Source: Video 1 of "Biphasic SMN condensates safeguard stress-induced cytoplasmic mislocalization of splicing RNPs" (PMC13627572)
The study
SMN (survival motor neuron protein) works in the cytoplasm and nucleus to help build the RNA-protein particles that carry out splicing; its loss causes spinal muscular atrophy. The authors expose cultured cells to stress that increases molecular crowding, then remove it, and examine SMN and its partners.

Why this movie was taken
It follows SMN in living cells through stress and recovery. The cells are human IMR90 lung fibroblasts stably expressing full-length SMN tagged with eYFP (yellow), the only marker described. Non-yellow pixels in the frames are not explained. An image was taken before treatment; medium was then replaced with medium containing 400 mM sucrose (hyperosmotic) for 180 min, then with sucrose-free medium for another 180 min. Widefield, 60x oil objective; single panel, 17 frames. Cells were refocused by hand at each time point, so focus and position may jump. No clock or scale bar is visible in the frames supplied; frame intervals are not stated and may be uneven.

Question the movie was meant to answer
Does the distribution of SMN within the cell change during hyperosmotic stress and after its removal, and if so where and how fast?

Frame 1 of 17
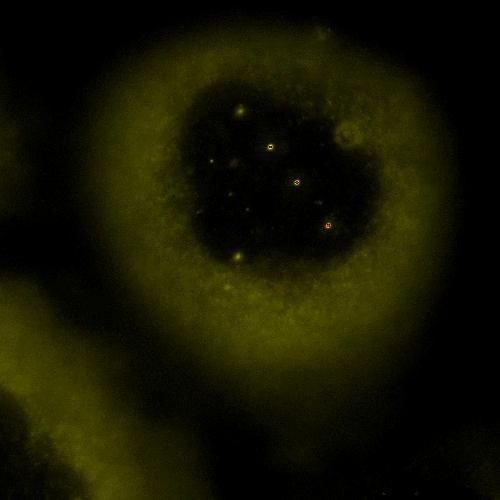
SMN in this fibroblast is split between two working pools, and before stress both are in place. In the cytoplasm, eYFP-SMN forms a broad, faintly grainy haze around the nucleus. From other work, SMN there acts with the Gemins to load Sm-protein rings onto small nuclear RNAs, after which SMN and the new snRNPs enter the nucleus. The nucleoplasm is almost empty of SMN, so nuclear SMN is held in compact foci: about five prominent spots and several fainter ones. These are probably Cajal bodies or gems, condensates in which SMN meets coilin and maturing snRNPs, although no second marker confirms this. The odd-coloured pixels in the brightest foci may be display saturation, so their intensities should not be compared. A small ring at the nuclear edge remains unidentified.

Being first, this is presumably the pre-treatment image. The neighbouring cell, partly in view, shows the same SMN-rich cytoplasm around a dark nucleus. Sucrose at 400 mM will draw water out of the cell, concentrating its macromolecules and salts. Crowding could drive SMN into new condensates, while altered interactions or signalling could dissolve the nuclear foci. Washout will then test whether any redistribution is reversible.

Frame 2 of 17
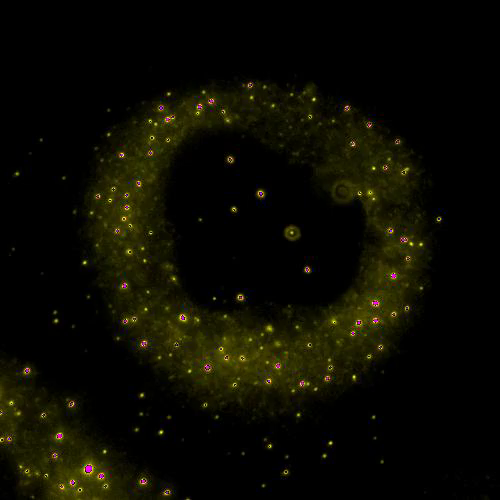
SMN in the cytoplasm has condensed into more than a hundred discrete granules in this cell alone, and its haze has lost about half its displayed signal. The neighbouring cell responds the same way, and puncta also appear in the thin peripheral cytoplasm, where SMN was too dilute to see. Refocusing alone is unlikely to explain this, since nuclear foci were already sharp before. The change fits the start of sucrose treatment: water loss concentrates SMN and its partners, probably pushing them to demix. Granules appearing throughout the cytoplasm suggest assembly from local material. In other mammalian cells many proteins condense within about 10 s of osmotic shrinkage (PMC7948973), and SMN can also join stress granules; one marker cannot separate these possibilities. A weaker haze remains, so some SMN is still dispersed.

The nucleus responds differently. Its main foci persist in recognisable arrangement, on average roughly a tenth closer together, as expected if the nucleus is shrinking. However, the SMN-poor nuclear area is no smaller, so focus or rotation could explain the shift. One focus now looks like a defocus ring, so the ring at the nuclear edge may be the same optical effect.

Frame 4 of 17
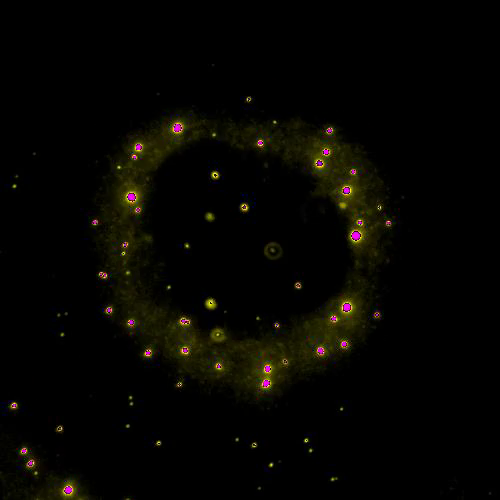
SMN's cytoplasmic granules are coarsening: the many small ones have given way to fewer, much larger and brighter ones around the nucleus, through a gradual intermediate stage. The haze between them has dimmed, so the granules are probably still drawing in dispersed SMN. Bleaching could dim the haze but would not enlarge granules, and focus alone fits poorly because the small peripheral puncta stay sharp. Liquid-like condensates coarsen by fusion or by transfer of molecules from small to large droplets. Several granules now touch in pairs, which fits fusion, but no merger can be followed between these widely spaced images. In the thin periphery SMN puncta stay small, perhaps because they have less material and fewer neighbours.

The main nuclear foci persist and do not coarsen comparably. They are no closer together and the dark nuclear area is no smaller, so my earlier suggestion of nuclear shrinkage gains no support. Faint extra spots near the nuclear edge could be cytoplasmic granules above or below the nucleus.

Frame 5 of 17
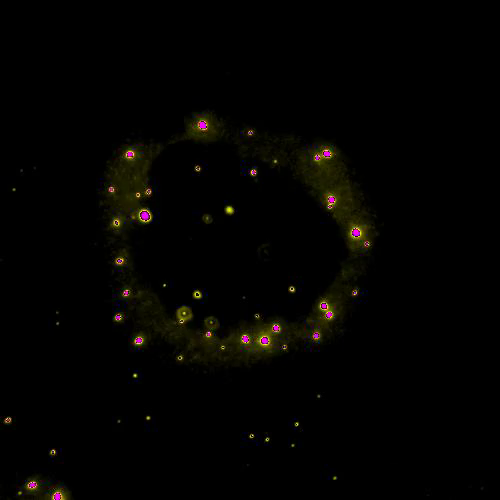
Cytoplasmic SMN stays condensed, but coarsening is less obvious than before. There are somewhat fewer granules around the nucleus, while the survivors look no larger overall. Loss to other focal planes or slower exchange of material could account for this. SMN in the haze is now sparser and patchier, and the SMN-containing zone is narrower below the nucleus. Continued recruitment into granules or cytoplasmic contraction under sustained water loss, probably still in sucrose, could produce this; bleaching may contribute.

Granules have changed positions relative to one another and can no longer all be matched, so they are probably mobile. Close pairs still persist beside the nucleus, leaving fusion possible but unproven.

Several main nuclear foci keep a recognisable arrangement, although they shift and some dim as focus changes. Nuclear SMN therefore shows no clear dissolution. A bright, angular ring beside the lower nuclear edge supports defocus as the origin of the rings, rather than hollow SMN bodies.

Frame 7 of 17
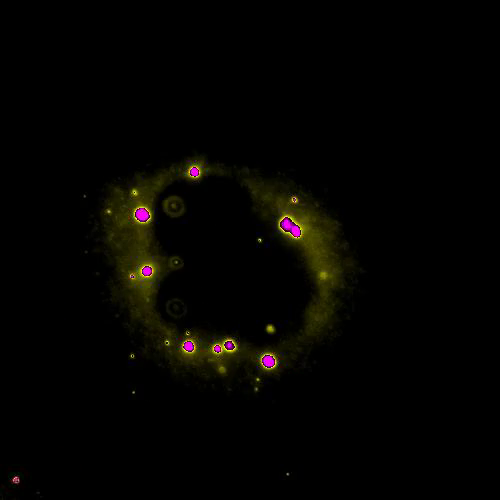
SMN's cytoplasmic granules have resumed coarsening: step by step, the roughly two dozen around the nucleus have given way to fewer than ten large ones and some small remnants. On one flank, two touching granules form a dumbbell in successive images. If it is the same pair, they are fusing slowly, as viscous condensates would, although overlap in depth or display saturation could also join them.

The cell is contracting too. Its SMN-filled outline loses about a fifth of its area, and the dark nuclear area about a third, with an indented edge. This supports the nuclear shrinkage I had set aside. Continued water loss could contribute, but osmotic shrinkage is usually rapid and this contraction comes several images after SMN first condensed, so slower cell rounding is also possible. The SMN haze is brighter again, so progressive depletion or bleaching alone no longer fits; a compacted, thicker cytoplasm or a new focal plane could explain it.

Most peripheral puncta have gone, through retraction, dissolution or focus. In the nucleus, the familiar arrangement of foci is hard to follow. Two sharp spots and three defocus rings still lie over the nucleus or at its edge, close to the earlier number of main foci, so most nuclear SMN bodies have probably left focus rather than dispersed, although some could be granules above or below the nucleus.

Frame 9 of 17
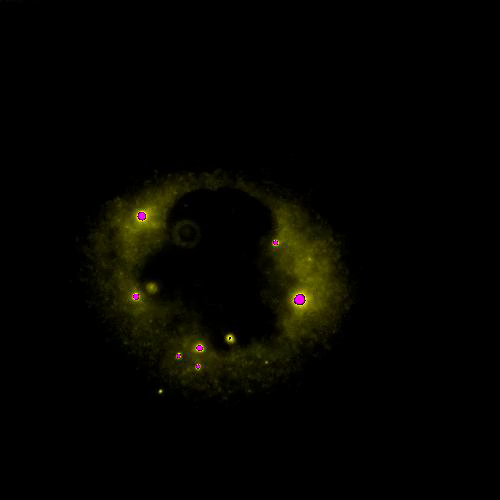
SMN's cytoplasmic condensates have probably passed from coarsening into partial dissolution. The touching pair became one oval granule, then a single rounder granule sat lower on the same flank. If these are the same body, this is the best evidence so far for liquid-like fusion followed by rounding. The granule also ends smaller, however, and most other sharp granules are smaller than the large ones before. Meanwhile the SMN haze has brightened and spread outward, as expected if granules release SMN. Some granules have gone out of focus, so fewer in view does not by itself prove loss.

The trigger is uncertain. Sucrose removal would dilute the cytoplasm, but the dark nuclear area shrinks by about another fifth and is more deeply indented, giving no sign of reswelling. Adaptation during continued stress, through solute uptake or changed SMN interactions, could also weaken the condensates.

The original nuclear foci cannot be matched one by one, but SMN has probably not dispersed from the nucleus. Three bodies, sharp or as rings, keep a triangular arrangement over its upper part, at its left edge and at its lower edge. The upper and lower ones draw about a quarter closer together. Refocusing would not do that, although tilt could, so they probably move with a contracting nucleus.

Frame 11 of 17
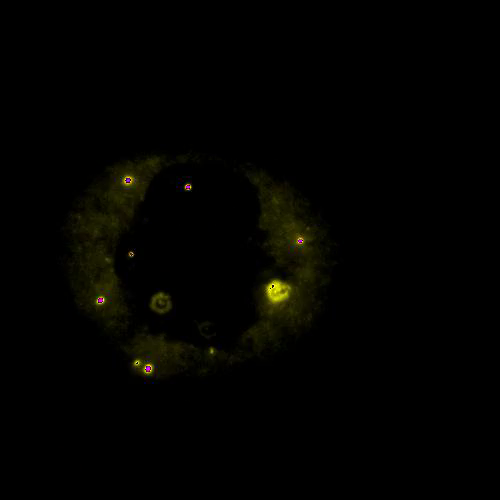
The nucleus is now regaining volume, the first sign of osmotic recovery in this cell. Over two successive images its SMN-poor area enlarges by about a third and the deep indentation smooths out. The SMN bodies over the upper and lower nucleus also end about a fifth farther apart, which a new focal plane would not produce. Water re-entering after sucrose removal would do this and would dilute crowded SMN, though adaptation during stress remains possible.

The cytoplasmic SMN condensates that stay sharp are mostly small. One beside the nucleus holds its size at first, then shrinks, which fits dissolution once crowding eases. The haze has dimmed rather than brightened, so my earlier reading of it as SMN release is weakened; dilution, focus or bleaching could dim it. The largest granule has become a broad, uneven ring, probably defocus rather than hollowing. Near the lower nuclear edge, a cluster of three came together as a touching pair, then appears as one larger and one small granule; partial fusion is possible but unproven.

In the nucleus, the upper body has come sharply into focus where a ring lay before, a fainter one remains at the left edge, and the lower one has become a faint ring. They keep the same triangle, so they are probably surviving nuclear bodies, although overlying granules remain possible.

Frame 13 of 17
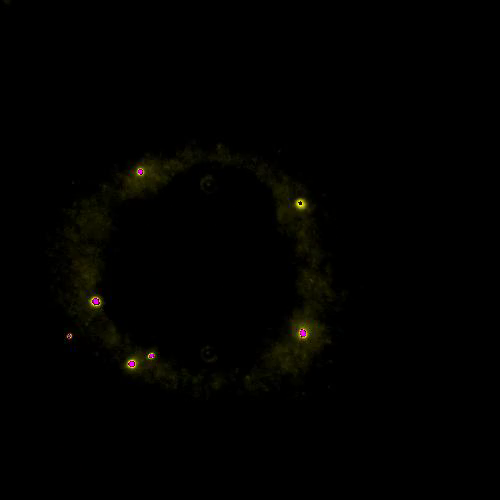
The nucleus keeps regaining volume, and its swelling is outpacing any loss of cytoplasmic SMN condensates. Its SMN-poor area widens in both steps and becomes rounder, leaving the perinuclear cytoplasm as a thin, dimmer rim. This strengthens the case for water re-entering after sucrose removal, which would dilute dispersed SMN, though bleaching or focus could add to the dimming.

Five prominent SMN granules and two smaller ones remain sharp around the nucleus or just beyond the rim, with no consistent shrinkage, so my earlier inference of progressive dissolution now looks premature. Falling crowding alone may not quickly dissolve these bodies; slow exchange or maturation into a more stable state could explain the lag. The pair near the lower nuclear edge still has not merged.

The broad ring beside the nucleus resolved into one compact granule, confirming defocus rather than a hollow body. Similarly, spots over the upper and lower nucleus switch between sharp points and faint rings, so some nuclear SMN bodies probably persist, although overlying granules remain possible.

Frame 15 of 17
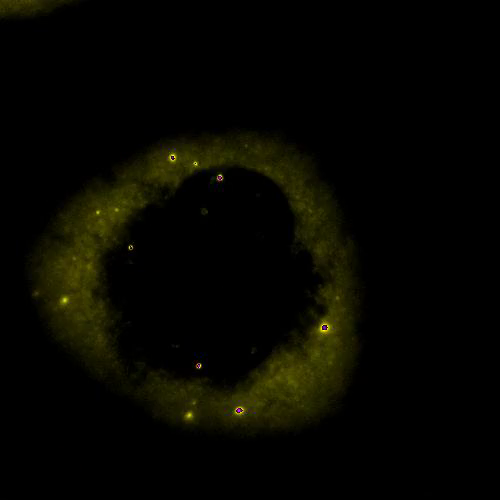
SMN is returning to the dispersed cytoplasmic pool as the cell recovers, but its visible granules can supply only part of it. The haze strengthens and spreads outward in both steps, while the granules shift from several large bodies to about three compact bright ones, a couple of softer ones and scattered small puncta. Water entry alone would dilute the haze and bleaching would dim it, so dissolving condensates probably contribute, and my last note's doubt about dissolution looks too strong. The displayed haze rises more than fourfold, however, far more than the signal lost from granules, although saturation hides how much SMN they held. A thicker or refocused cytoplasm, with dim haze rising above the display's black level, could supply much of the rise. Relief of crowding might brighten the tag too, but protein crowding dims YFP only to about 80% in vitro (PMC4783657).

Another cell's haze appears at a different edge of the view. It is not the neighbour that formed granules with this one, so it cannot show a shared recovery. The granules shrink mainly in the first step, as the nucleus completes most of its remaining swelling. The pair near the lower nuclear edge stays separate, then can no longer be matched, giving no support for fusion.

In the nucleus, the upper and lower spots sharpen and move slightly farther apart as cytoplasmic granules rearrange, and a third beside the left edge sharpens from a ring. These are probably nuclear SMN bodies that survived the stress.

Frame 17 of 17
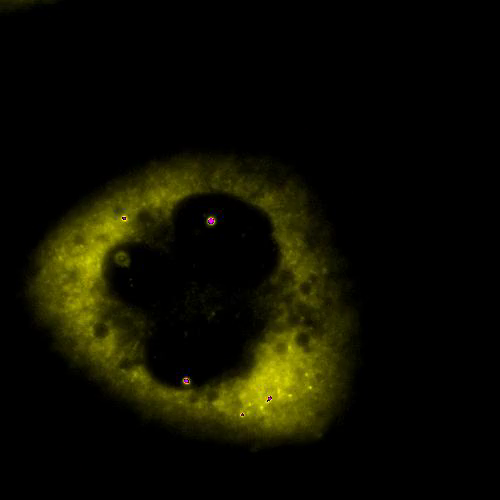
SMN finishes the movie mostly dispersed in the cytoplasm again. Its haze strengthens a little, then sharply in the last step, to about twice its earlier level, as prominent granules around the nucleus fall from about six to three small ones plus fine puncta. Release from dissolving granules could contribute, but those in view held too little displayed signal to explain the rise, unless saturation hides most of it. This cell may also have thickened or been refocused; the cell at the edge of the view dims, arguing against a general intensity gain.

The nucleus keeps its broad outline at first, then abruptly appears smaller and three-lobed with crisp edges. The upper and lower SMN bodies end only about an eighth closer together, so real contraction is probably modest. Much of the change may be a new optical section, or haze now showing in cytoplasm that was too dim to separate from the nucleus. My earlier outlines may therefore have overstated the swelling. Round SMN-free areas now stand out in the cytoplasm, probably vacuoles; in rat kidney fibroblasts, sucrose taken up over 24 h swells endolysosomes (PMC11151095).

The upper and lower spots persist and a defocus ring lies in the left lobe, keeping their triangular arrangement. This favours true nuclear bodies. Overall, cytoplasmic condensation looks largely reversible, with slow, incomplete recovery; the original set of nuclear foci is not clearly restored.

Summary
SMN helps assemble snRNPs in the cytoplasm and collects in nuclear bodies. Before stress (frame 1), it forms a cytoplasmic haze and a handful of prominent nuclear foci. By frame 2 it has condensed into more than a hundred cytoplasmic granules in one cell, probably because water loss concentrates SMN and its partners. By frame 4 these have coarsened, with the haze dimmed. By frame 7 fewer than ten large ones remain around a smaller, indented nucleus. By frame 9 the nucleus is smaller still, the granules have shrunk and the haze is partly restored.

The SMN-poor nuclear area enlarges over frames 10-14 and nuclear SMN bodies move apart, suggesting water re-entry after washout, but the haze dims until frame 13 and granules remain. They decline mainly in frames 14-17, and frame 17 shows mostly dispersed SMN with a few small granules. Three probable nuclear bodies keep a triangular arrangement from about frame 8 to 17, drawing together and spreading apart with the nucleus. Treatment lasted 180 min and recovery 180 min. Evenly spaced images would put washout near frames 9-10, where nuclear shrinkage reverses, but intervals and washout are not marked, so frames cannot be converted to minutes.

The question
The movie answers this partly. It clearly shows SMN shifting from cytoplasmic haze to granules by the first image after the pre-treatment frame (1 to 2), followed by coarsening (2 to 7). This shift largely reverses by the end (13 to 17), apparently more slowly than it began. Granules persist while the nucleus swells (10 to 13), whereas other proteins' osmotic foci in yeast vanish within seconds of shock removal (PMC6679407). The late haze increase far exceeds the signal displayed by the remaining granules. Focus, cell thickness, saturation and display clipping may contribute, so the amount and speed of SMN release are uncertain.

The nuclear answer is more limited: foci persist early (2 to 5), many then leave focus, and at least three bodies probably last through the later frames. Complete nuclear dispersal is not supported, but those three cannot be traced securely to the original foci. Transfer of SMN between nucleus and cytoplasm is not shown. Only one cell is followed well: its neighbour leaves the view by frame 8, the cell at the edge later is a different one, and there is no untreated control.

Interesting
First, cytoplasmic SMN granules coarsen, and a touching pair may become one rounded body (frames 7-9). This could mean viscous, liquid-like condensates. The study's other movie, of mechanically stressed cells imaged every 10 s, supports this: SMN granules form within tens of seconds, then neighbours close in and are replaced by single larger bodies. I am confident of coarsening and moderately confident of fusion. Rapid 3D imaging and FRAP under sucrose, with G3BP1 to identify stress granules, would test it.

Second, nuclear SMN foci do not coarsen comparably under the same stress (frames 2-5), and some probable bodies outlast the contraction and re-expansion of the nucleus (frames 8-17). Nuclear bodies may be held by coilin, RNA or chromatin, or the nucleus may have little free SMN to add. I am moderately sure of the difference, not its cause. Coilin co-imaging in z-stacks and nuclear FRAP, with and without coilin depletion, would help.

Third, the cell ends with round SMN-free areas in the cytoplasm and a three-lobed nucleus (frame 17). The areas may be sucrose-swollen lysosomes, and vacuole pressure or incomplete volume recovery may deform the nucleus, though a new optical section could also reveal the lobes. I am confident of the exclusion zones but unsure of their identity or any link. LAMP1 or dextran labelling, lamin staining and a non-sucrose osmolyte would test this.

